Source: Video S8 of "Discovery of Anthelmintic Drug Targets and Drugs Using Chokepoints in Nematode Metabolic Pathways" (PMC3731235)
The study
The authors search nematode genomes for metabolic chokepoint enzymes (those that make or use up a compound no other reaction does), pick existing drug-like compounds predicted to hit them, and test these on living worms.

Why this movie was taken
It belongs to a set of clips of untreated and compound-treated worms. It shows larvae of Haemonchus contortus, a blood-feeding parasitic nematode, exposed to compound 7, azelaic acid (an acne drug; predicted target 3-oxo-5-alpha-steroid 4-dehydrogenase). In the screen, about 20 L1 larvae per well were placed in 50 µl nematode medium with fecal slurry, with compound in DMSO at 0.078 to 20 µM; motility was judged against DMSO-only wells once larvae reached L3, and by eye at 72 h. The concentration and time point of this clip are not stated. Single transmitted-light view, a bright round field on black; no fluorescent marker, clock or scale bar. The frame interval is not given.

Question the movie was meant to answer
How do H. contortus larvae move and look in the presence of compound 7?

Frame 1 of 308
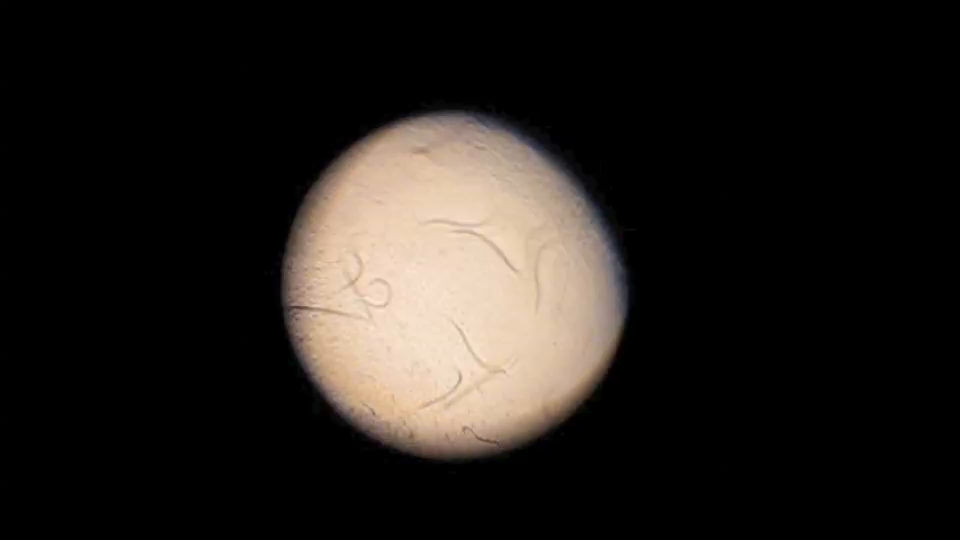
The animals here are Haemonchus contortus larvae, free-living stages of a parasite whose later stages feed on blood in the ruminant stomach. Like other nematodes, they move by contracting longitudinal muscle on one side while relaxing it on the other. The pressurised body cavity and elastic cuticle resist shortening, so the contraction becomes a bend, and motor neurons pass bends along the body. L1 and L2 larvae feed on microbes, whereas the L3 keeps its L2 cuticle as a sheath and lives on stored reserves. The experiment asks whether azelaic acid, predicted to block a steroid 5-alpha-reductase, disables them. Nematodes cannot make sterols from scratch and modify those they acquire, so such a block could plausibly disturb hormones or development. Motility would report that only indirectly, and would not prove the target was hit.

At least seven slender larvae are visible, with intact outlines and varied postures: shallow arcs, gentle S-bends, and one strongly looped body beside another larva. Several fade along their length, probably because they lie at different depths in the liquid. This variety fits larvae caught mid-undulation, but paralysed or dead worms can also lie curved, so one frame cannot establish activity. Stage cannot be determined confidently at this resolution.

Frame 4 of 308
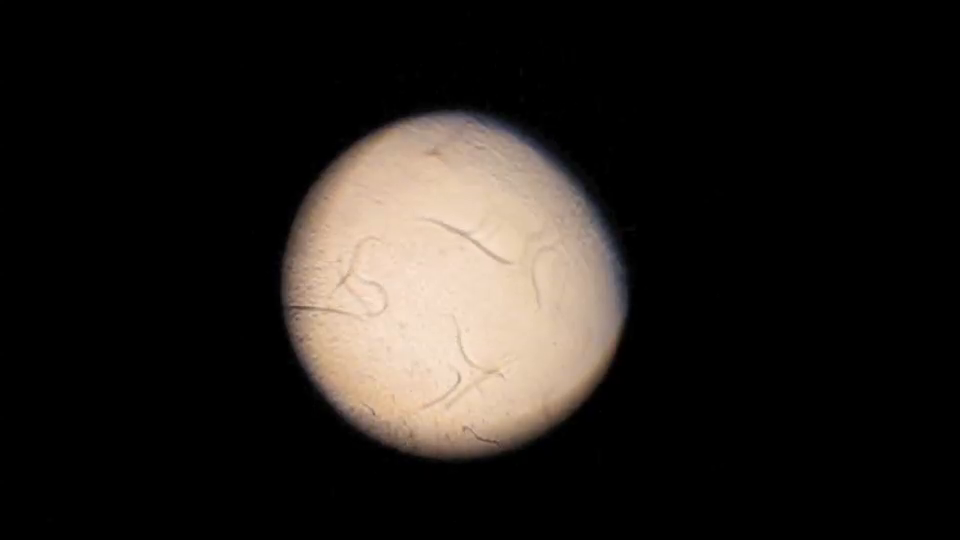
Several larvae are actively bending, so their neuromuscular system still works in the presence of azelaic acid. The tightly looped larva opens into a broader curve while its neighbour stretches into a long S, and the larva in the centre swings one end and deepens its bend. The arched larva on the far side also tightens its arch. Neighbouring larvae change in different ways while nearby specks and other bodies hold position, which argues against stage movement or a shared current. Local contraction on one side with relaxation opposite is the likely cause, though passive recoil could help the loop open.

The two upper larvae now overlap so closely that they look almost like one body, and their individual movements cannot be separated. The curved larva below the centre barely changes; stillness over so few frames could be a pause, so it does not show paralysis, and with dose and timing unstated, partial slowing remains possible. The small dark, kinked object near the field's edge should not be counted as a still larva: it lies in the same place in the study's untreated clip, so it is probably dirt in the viewing optics.

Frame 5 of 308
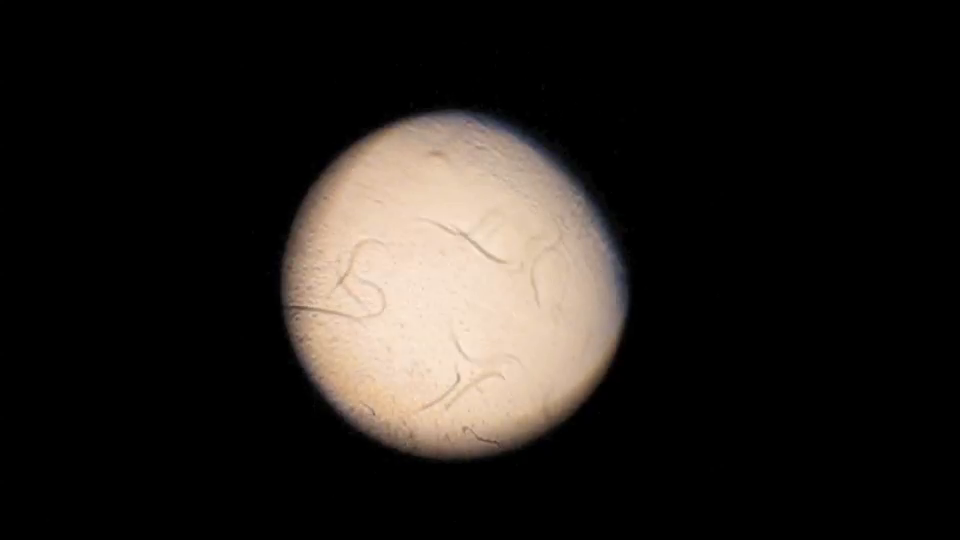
The larva in the centre throws its far end into a bend opposite to the one in its midbody, so it now forms a shallow S. Such alternating bends are what nematodes make when opposite muscle strips contract at different points along the body, so local, coordinated control of the body-wall muscle probably persists with azelaic acid present. One interval cannot show whether the bend is travelling, or in which direction.

This movement lifts the central larva clear of the one it had crossed, whose hooked tip stays in nearly the same place. The two upper larvae also part slightly, revealing two outlines and a faint curled end, but which body owns that end is unclear. Near the opposite edge, the looped body now runs smoothly into the long larva beside it, so they may be one animal or two aligned by overlap.

The arched larva changes little over this one interval.

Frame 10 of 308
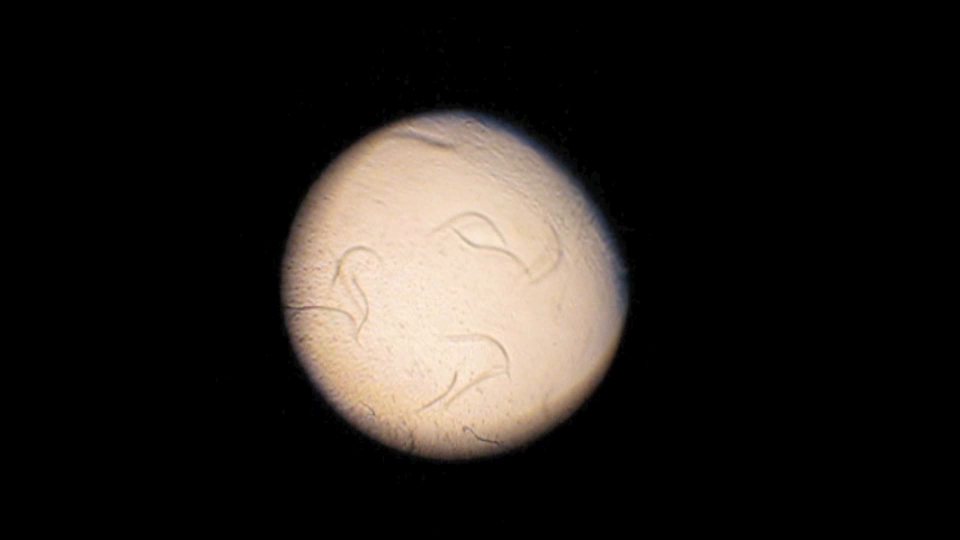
Bends now travel along the larvae, so the body-wall muscle is being driven in sequence, which one interval could not show before. In the central larva, the arch at the end nearest the lower pair moves into the midbody, while the opposite bend shifts toward the other end and flattens. Motor neurons probably pass contraction from segment to segment while the opposite muscle relaxes. Forward-moving nematodes send waves from head to tail, but I cannot tell which end is the head.

The arched larva reverses its curvature, and the upper pair part as one humps into an arch and the other forms an S. The looped larva uncoils and its free end now crosses the tip of the long larva, so these are two animals. Near the field's rim, a dark spot becomes a long body, probably another larva moving into view or focus.

The lower two larvae mostly hold position, though one loses its hooked tip. Azelaic acid has therefore not paralysed most of these larvae, but without timing or a control, slowing cannot be excluded.

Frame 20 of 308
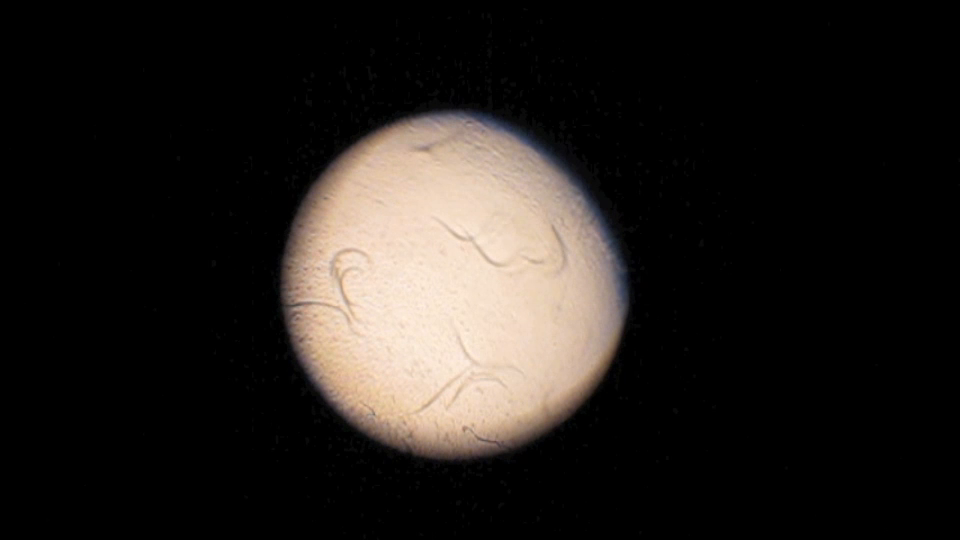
The larvae are now completing bending strokes, with the active side of the body wall switching from one flank to the other. The central larva's deep arch straightens, then the body curves the opposite way. One of the upper pair similarly loses its hump and sags into the reverse curve as the pair overlap again. Such reversals need one muscle side to relax as the other contracts. In *C. elegans*, excitatory cholinergic and inhibitory GABA motor neurons generate this alternation (PMC7986531), and they probably do so here.

The lower two larvae, which I described as mostly holding position, also bend: one straightens and the other curls its free end into an arch, while their far ends stay nearly fixed. Near the edge larva, another larva curls into a hook nested inside its neighbour's.

Most larvae flex with little net travel, as nematodes often do in liquid. Coordination survives azelaic acid exposure, but without a frame interval, beat rate cannot be judged.

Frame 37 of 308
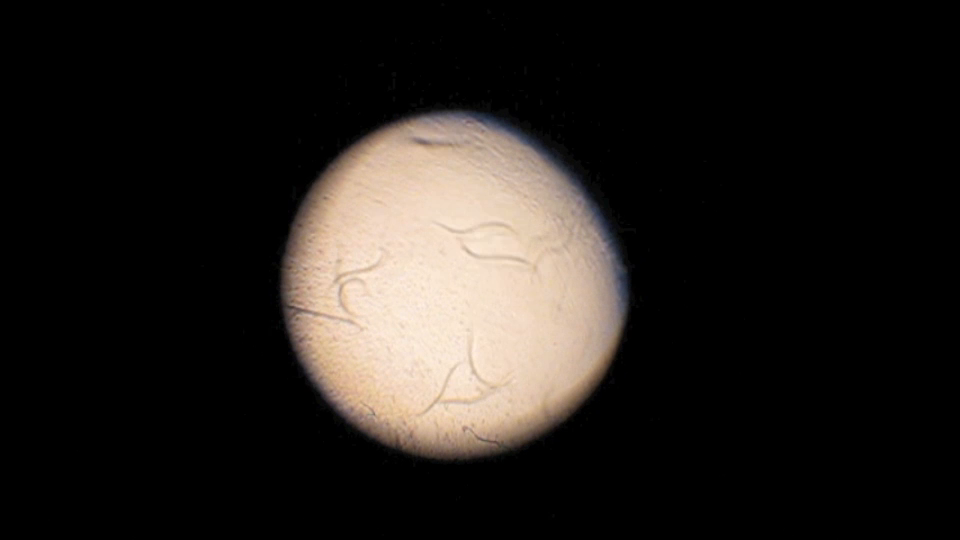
The larvae are cycling rather than making isolated strokes: the upper pair returns to almost the same crossed posture within about 14 frames, after parting through a hump and opposing S-bends. They have already begun the next cycle, with one humped and the other stretched, as they were near frame 10. A motor circuit probably generates this rhythm, with stretch feedback helping to time it, as in *C. elegans*. The two keep step, perhaps through contact or fluid coupling, though similar natural rates could explain it.

The central larva closes into a deep C, straightens and then reverses. Toward the rim, the pace is slower: the outer hooked larva unrolls into an S and the edge larva straightens only late, while the inner hook persists. Different stages, behavioural states, contact or uneven drug effects could explain this.

Rhythmic drive therefore survives azelaic acid, but frames alone cannot give beats per second.

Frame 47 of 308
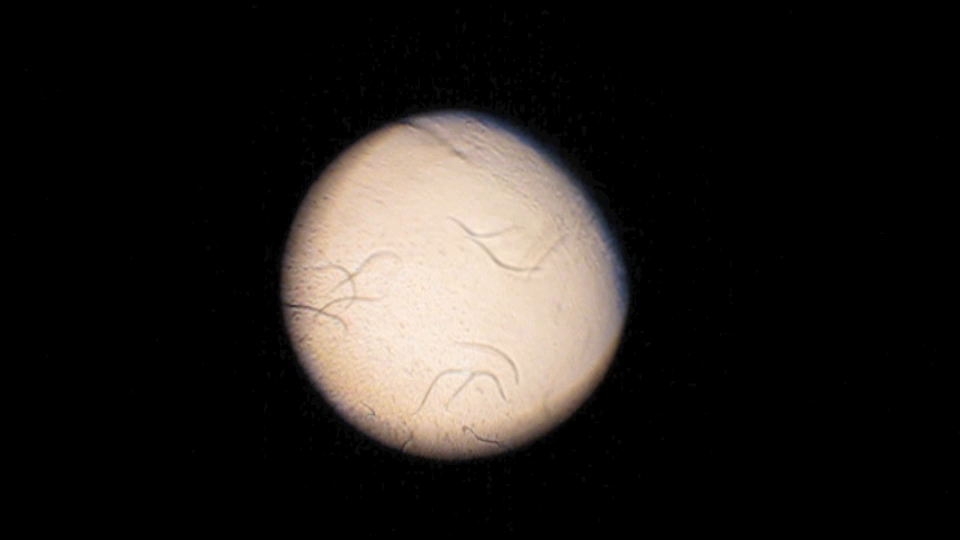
The upper pair now shows which way the waves run: each bend starts near the end facing the faint larva beyond them and moves toward the opposite end. In the upper body the hump travels this way, and a trough follows and replaces it; the lower body does the same. If they are swimming forward, with waves passing head to tail as in other nematodes, their heads probably face that faint larva, but net advance is too small to confirm it.

The central larva reverses its C into an arch, and the two beside it arch the same way. Fluid coupling or chance could explain this match.

Near the rim, the inner hook that had persisted opens into a shallow arch as the crossing larvae rebend, so its delay was not lasting paralysis. The blurred body at the far rim swings to a new angle, supporting a live larva.

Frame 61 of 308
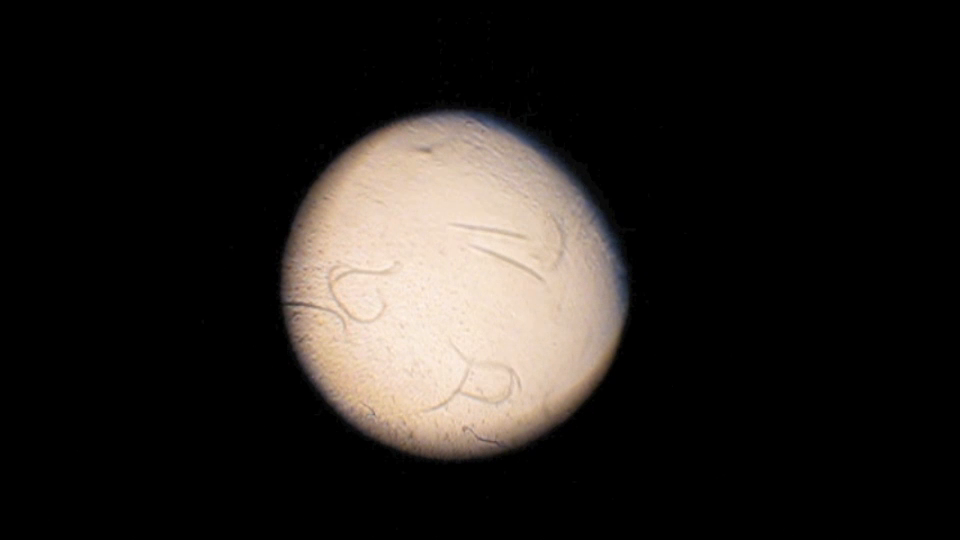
The upper pair breaks its rhythm: both larvae straighten together and stay nearly straight for about nine frames, much of their earlier cycle. A slight bend appears at the ends facing the faint larva, where waves began before, but does not grow into a visible wave. The motor circuit may be pausing, or the larvae may have rolled so that their bends lie edge-on to us. Such a pause need not be a drug effect.

Other larvae keep bending. The central larva and its two neighbours reverse their arches, meet and recross, though overlap hides who is who. Near the edge larva, one body deepens its arch, then flattens and flicks its free end the opposite way, while another curls into a deep C. The far-rim larva shrinks to a dark spot, as near frame 4, probably by turning end-on or leaving focus. A short dark end at the near rim changes angle and slips from view, so it probably belongs to a live larva.

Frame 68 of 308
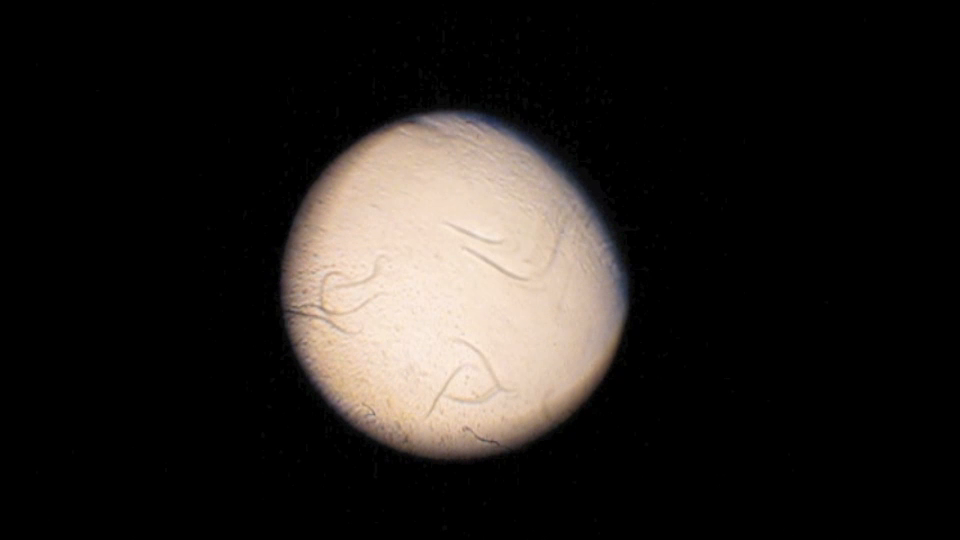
The upper pair resumes bending, so its straight spell was a brief interruption, not lasting paralysis. Both larvae first arch gently and flatten again by frame 66, then sag into a shallow reverse bend as the ends facing the faint larva flex the opposite way, the same ends where earlier waves began. At frame 67 the whole well is nudged by about a twentieth of a body length, so small shifts at that moment are passive, and the jolt might have helped restart the bending. By frame 68 both bodies also look shorter, with faint continuations beyond their sharp ends. They are probably tilting out of the focal plane, so rolling or tilting could also explain the earlier straightness, though a motor pause remains possible.

The faint larva beyond them opens its arc and sweeps one end to the lower larva's tip, where they nearly merge in outline. In the central group, one body unrolls its arch and kicks its tip outward while another hooks its end. Beside the edge larva, the deep C relaxes into an S, its neighbour curls its free end, and a second body comes into view along the rim. The far-rim spot gives way to a blurred streak, as before. Muscle alternation therefore continues across the group.

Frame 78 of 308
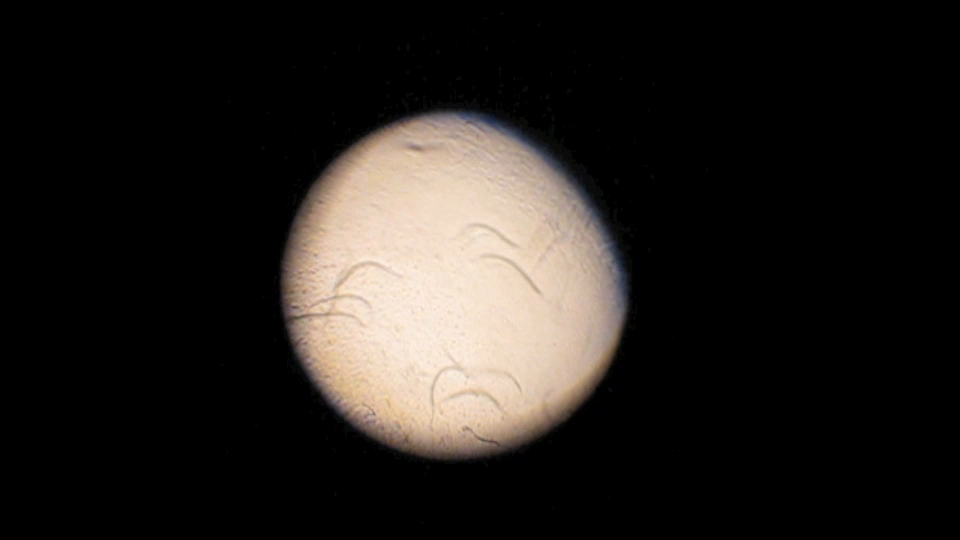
The upper pair has resumed full swimming waves, confirming that the straight spell was not lasting paralysis. In each body a new hump forms at the end facing the faint larva, displaces the trough through the midbody and reaches the opposite half by about frame 78. Motor neurons are therefore probably still passing contraction along the muscle in the same direction as before. The trailing ends fade as the hump arrives, probably tilting out of focus.

The edge group and the central group also re-bend, so nearly all the clear larvae now arch toward the same side. Fluid coupling could align close neighbours, but across separate groups similar natural rates and chance are likelier. Specks lying among the larvae keep their places, which argues against a shift of the whole well.

The far-rim larva slides inward and foreshortens to a dark spot. One central larva reaches an end out toward the near rim and then withdraws it. No new impairment appears.

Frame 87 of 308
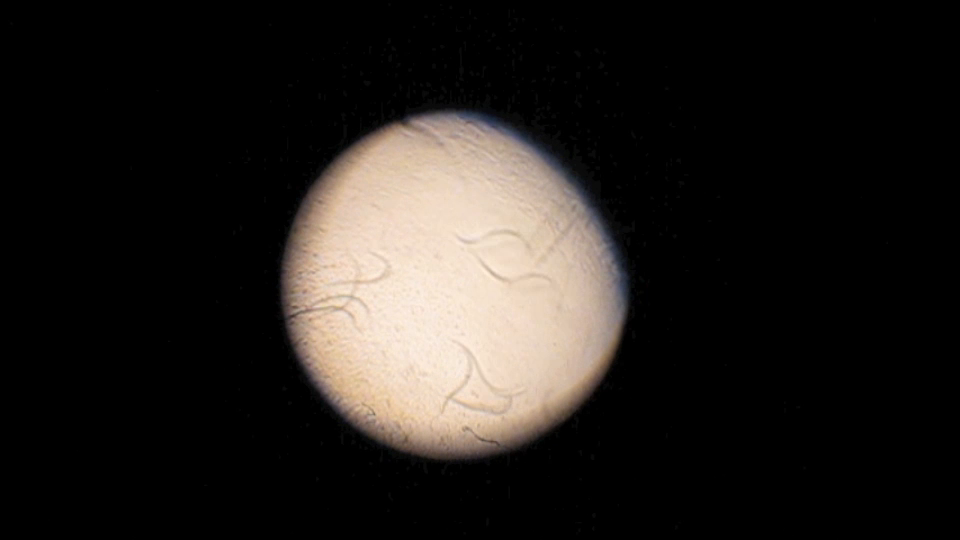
The larvae pass a fresh half-cycle of bending along their bodies, and several start it at the end facing the same way. In the upper pair, the ends facing the faint larva turn from straight to trough, then to a new hump by frame 87, while the trough moves into the opposite half. This again fits waves running from probable head to tail.

In the central group, two arches flatten as their corresponding ends flick up, and those ends then curl as the bodies sag into the reverse bend. The third larva's arch unrolls as its free tip swings out and the body bends the other way. Near the edge group, the uppermost body similarly curls its free end from nearly straight into a deep C. Shared heading could explain this, but heads are still not resolved.

The edge larva and its inner neighbour change much less, as in their earlier slow spell. The far-rim larva stretches into a streak again. Sequential muscle drive therefore persists with azelaic acid.

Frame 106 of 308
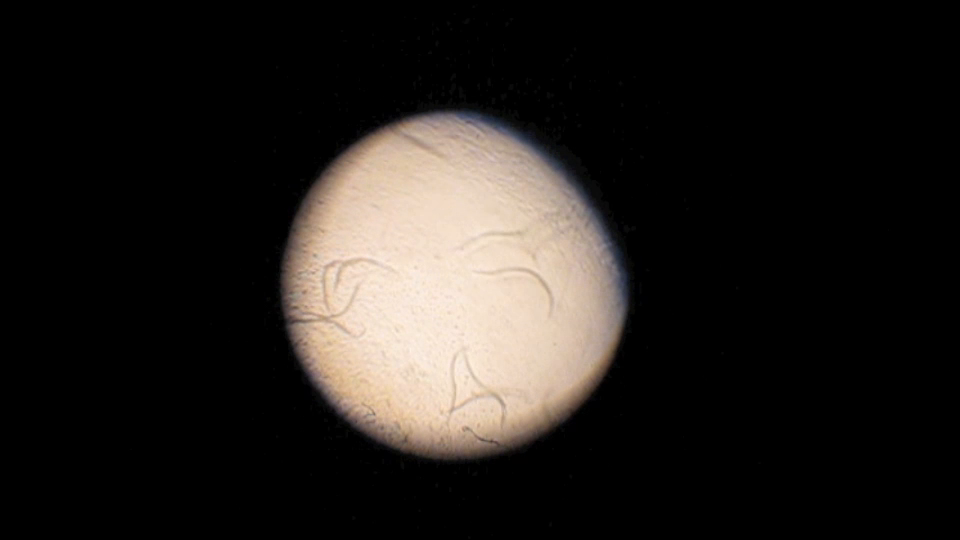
The larvae keep a steady swimming rhythm: the upper pair completes a full cycle and returns at about frame 103 to nearly its frame 87 posture, some 16 frames later and close to the roughly 14 I estimated earlier. The motor circuit is therefore not visibly running down over this stretch. In the lower body, the hump leaves the end facing the faint larva, a trough follows, and a new hump deepens there by frame 106.

In the central group, the lowest body turns from a trough into an arch, and its neighbour reverses its bow as the three bodies form a triangle. Beside the edge larva, the inner neighbour swings from a downward arch through straight to an upward C in about ten frames, so its earlier slow spell was temporary. The edge larva lags, curling only its free tip while its rim end stays put, perhaps held by contact.

The far-rim larva foreshortens, fades and returns as a streak at a similar interval, so its disappearances are probably swimming strokes tilted in depth.

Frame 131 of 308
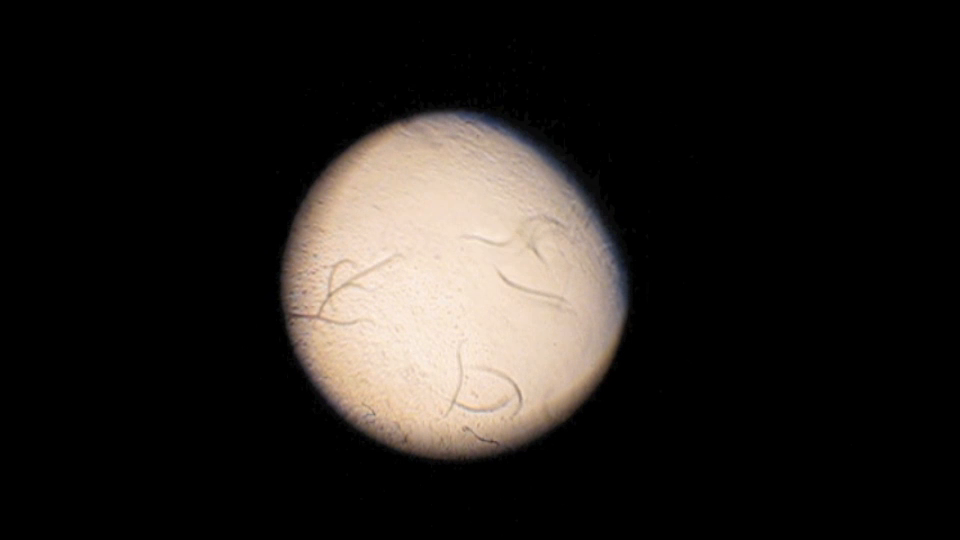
The larvae keep swimming, but each runs at its own rate, so separate motor circuits rather than a shared fluid rhythm probably set the pace. In the lower larva of the upper pair, a hump travels away from the probable head, a deep trough follows and a similar hump returns after about 15 frames. The outermost central larva also goes from arch to trough and back in about 17 frames, while the lowest one beside it makes only a single arch-to-trough reversal. Near the edge larva, a C-shaped body straightens, rebends and straightens again in about 21 frames. This weakens fluid coupling as the reason for matched bends.

The edge larva stays hooked longest, then relaxes and flicks its free tip. The second trough in the upper pair's lower larva is shallower and barely changes at the end, which could be slowing, a pause or tilting. Whether azelaic acid contributes to these differences cannot be judged without a control.

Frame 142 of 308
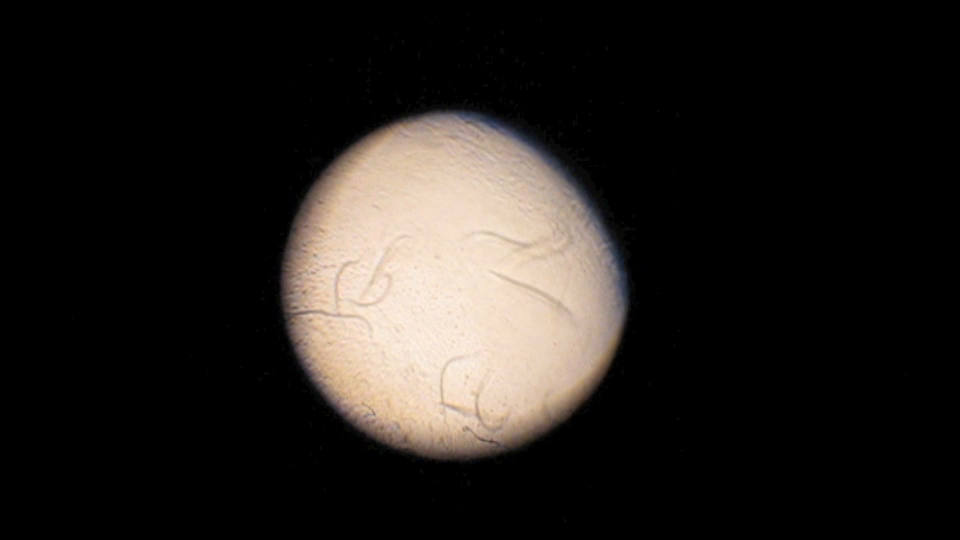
The larvae reverse their bends again, and the upper pair falls out of step, which further favours separate motor circuits over shared pacing. In its lower larva, the shallow trough flattens within a few frames into a nearly straight body with only a slight arch, so the stillness I noted was not a lasting stop. Its stroke stays weak, or is tilted edge-on. The upper larva swaps its trough for a hump that shifts away from the faint larva, the usual wave direction.

In the central group, one larva's outward bow straightens and becomes the opposite C in about nine frames. Its free tip swings outward before the midbody reverses, suggesting that the bend starts there. Its neighbour folds one end into a hook, while the lowest body's trough flattens.

Near the rim, the edge larva curls its free end the opposite way and a crossing larva coils into a C, but the inner hook barely changes. Muscle alternation therefore persists with azelaic acid, though unevenly among larvae.

